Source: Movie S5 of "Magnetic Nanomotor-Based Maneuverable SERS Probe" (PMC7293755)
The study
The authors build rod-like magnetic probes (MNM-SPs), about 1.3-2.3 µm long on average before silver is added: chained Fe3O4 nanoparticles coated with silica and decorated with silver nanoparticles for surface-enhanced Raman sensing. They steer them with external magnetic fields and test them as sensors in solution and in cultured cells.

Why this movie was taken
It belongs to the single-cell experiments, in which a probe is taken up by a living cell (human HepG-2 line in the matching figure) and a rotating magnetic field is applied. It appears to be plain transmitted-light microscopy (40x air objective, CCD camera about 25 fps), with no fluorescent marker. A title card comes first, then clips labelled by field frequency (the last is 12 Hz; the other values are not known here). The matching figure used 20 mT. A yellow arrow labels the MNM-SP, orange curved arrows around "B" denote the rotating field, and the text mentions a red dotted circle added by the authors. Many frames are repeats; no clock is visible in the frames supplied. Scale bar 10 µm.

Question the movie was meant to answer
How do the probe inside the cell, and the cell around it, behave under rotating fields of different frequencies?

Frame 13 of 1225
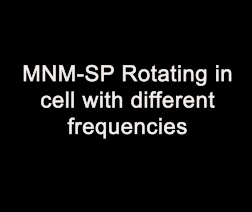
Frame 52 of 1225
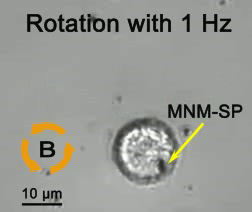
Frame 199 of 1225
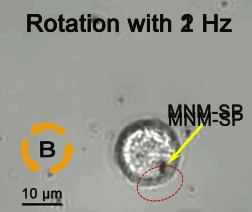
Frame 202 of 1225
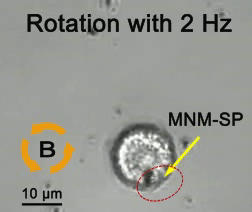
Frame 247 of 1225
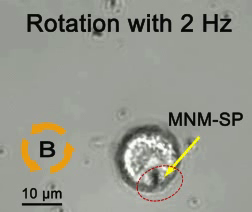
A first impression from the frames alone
The cell restrains the rod at the lowest frequency and releases it at the next one. Seen: at 1 Hz the rod rocks over about 80°, winds up and snaps twice per field turn, and the cell's granules turn and recoil with it. At 2 Hz it makes full turns in step. Established: viscous drag grows with frequency, so simple step-out would give the opposite order. Inference: an elastic tether or a tight seat stalled the rod at 1 Hz. It then yielded, or the rod moved out of it, because the rod sits 2-3 µm further along the rim at 2 Hz. This may be a yield event, in which magnetic torque frees a probe from the cytoskeleton or widens its compartment. A seat that resists only at low frequency is another possibility.

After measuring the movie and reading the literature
Magnetic rod rocks at 1 Hz, turns at 2
In one cell a magnetic rod only rocked back and forth at the slowest field rotation but made full, uneven turns in a later clip at twice the speed, after it had also moved within the cell; the cell seems to have held it at first, but what changed, and whether anything yielded, was not tested.

What could not be tested comes first: there is one rod in one cell, the clips are spliced, the field in each is unmeasured here, and no uncut 1-2-1 Hz sweep exists. The motion can be checked; its cause cannot.

A rod in a cell should follow a slowly rotating field more easily than a fast one, because viscous drag grows with speed. The first reader saw the reverse, and the pixels support that. In water a rod at 1 Hz sweeps every angle at about 14 degrees per frame, which fixes playback at about 25 frames per second. In the cell at 1 Hz the rod climbs with the field to 99-123 degrees, then drops back, 11 times out of 11, and never enters about two fifths of the half-circle of orientations. With one phase per frame after folding, a forward crossing lasting 20 ms or more would have been caught; at the 2 Hz speed, 6.6 of 45 samples should have fallen there. The rod centre differs between alternate half-turns by 0.2 um at 1 Hz, small but not zero, and 0.8 um at 2 Hz. Granules wind a few degrees and recoil. Tilt out of plane after each drop remains a reservation.

The release is less complete than described. At 2 Hz the rod still dwells on the same axis, the dwell does not fade steadily at 3-5 Hz, and the granules still wag, now once per turn. The rod lies about 3 um further round, but the granules have turned 13-14 degrees too, so part of that is the cell.

Rocking at twice the field frequency is the predicted behaviour of an elastic solid, while published wires in cells turned at low frequency. An elastic seat at 1 Hz is the best reading, about 75%. The unequal half-cycles and the once-per-turn granule component do not follow from it and hint at a permanent moment or a small steady field. The axis also matches a slight bias seen in water, so it may belong to the coils.

What changed is open. A different spot in the cell is likelier than yielding: drop peaks show no trend over the 1 Hz clip, with only 6 and 5 drops per half-turn type. A weaker field cannot be excluded.

The paper does not report the rocking; it plots about 0.8 Hz for a 1 Hz field, which this example does not show. The use is a caution about counting rocking as rotation and a lead for a sweep, not evidence of yielding.

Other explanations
1. Full turns at 1 Hz missed between frames or made out of plane. Against: 11 of 11 drops without a forward frame; only crossings shorter than about 20 ms could hide; half-turn offset a third of that at 2 Hz. For: the rod looks short and hooked after each drop (aspect 1.6-1.9), so tilt is likely, and the 1 Hz offset is not zero. About 10%.
2. Weaker field in the 1 Hz clip. Nothing in the movie or text read excludes it. The water plot used 10 mT against 20 mT in cells, so turning in water does not show the 1 Hz field in the cell was full strength. About 20%.
3. Field not circular or a small steady field. Water residual 4.6 deg, twice per turn, weak preference near 87 degrees; the cell dwell is at 89-95. Granules turned 13-14 degrees between clips but the axis only about 5. It may set the axis; too weak alone to stop a free rod. A steady field or permanent moment would explain the unequal half-cycles.
4. Viscous step-out: disfavoured, since it should be worse at 2 Hz in the same place and field.
5. Splice: order and elapsed time unknown. Cannot be excluded.

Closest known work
Nearest: PMC4728338 (opened, passages). Superparamagnetic wires in living fibroblasts and HeLa cells turn with the field at low frequency and oscillate above a critical one; a Kelvin-Voigt solid is predicted, and gellan gel shown, to give back-and-forth motion at twice the field frequency with no net turning. Same: the 1 Hz motion is that gel-type signature. Left as new: one intracellular example with rocking at the lower and turning at the higher frequency, across spliced clips. PMC13733821 (opened, passages): MDCK cells, synchronous at low and oscillating at high frequency. PMC12848370 (opened, passages): model of discs in viscoelastic media; elastic resistance limits amplitude at low frequency. PMC1524958 (not opened, abstract only): twisting of magnetic particles in macrophages as a probe of cytoskeletal mechanics.

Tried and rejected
Pixel-patch comparison of rod ends: clear at 1 Hz, indecisive at 2 Hz. First water track locked onto the scale bar, redone. 3-5 Hz folds are coarsely sampled (5 Hz gives five phases) and the axis strength does not fall steadily (0.46 at 3 Hz is above 2 Hz). 9, 11 and 12 Hz clips are aliased; 9 and 11 Hz show almost no preferred axis (0.07, 0.10), 12 Hz does (0.46 near 80 degrees); not used. Turning sense at 2 Hz from frames alone is ambiguous (5.76 clockwise and 6.26 counter-clockwise fit equally); it rests on the authors' arrow and 25 fps. A trend in rocking amplitude was sought and not found.

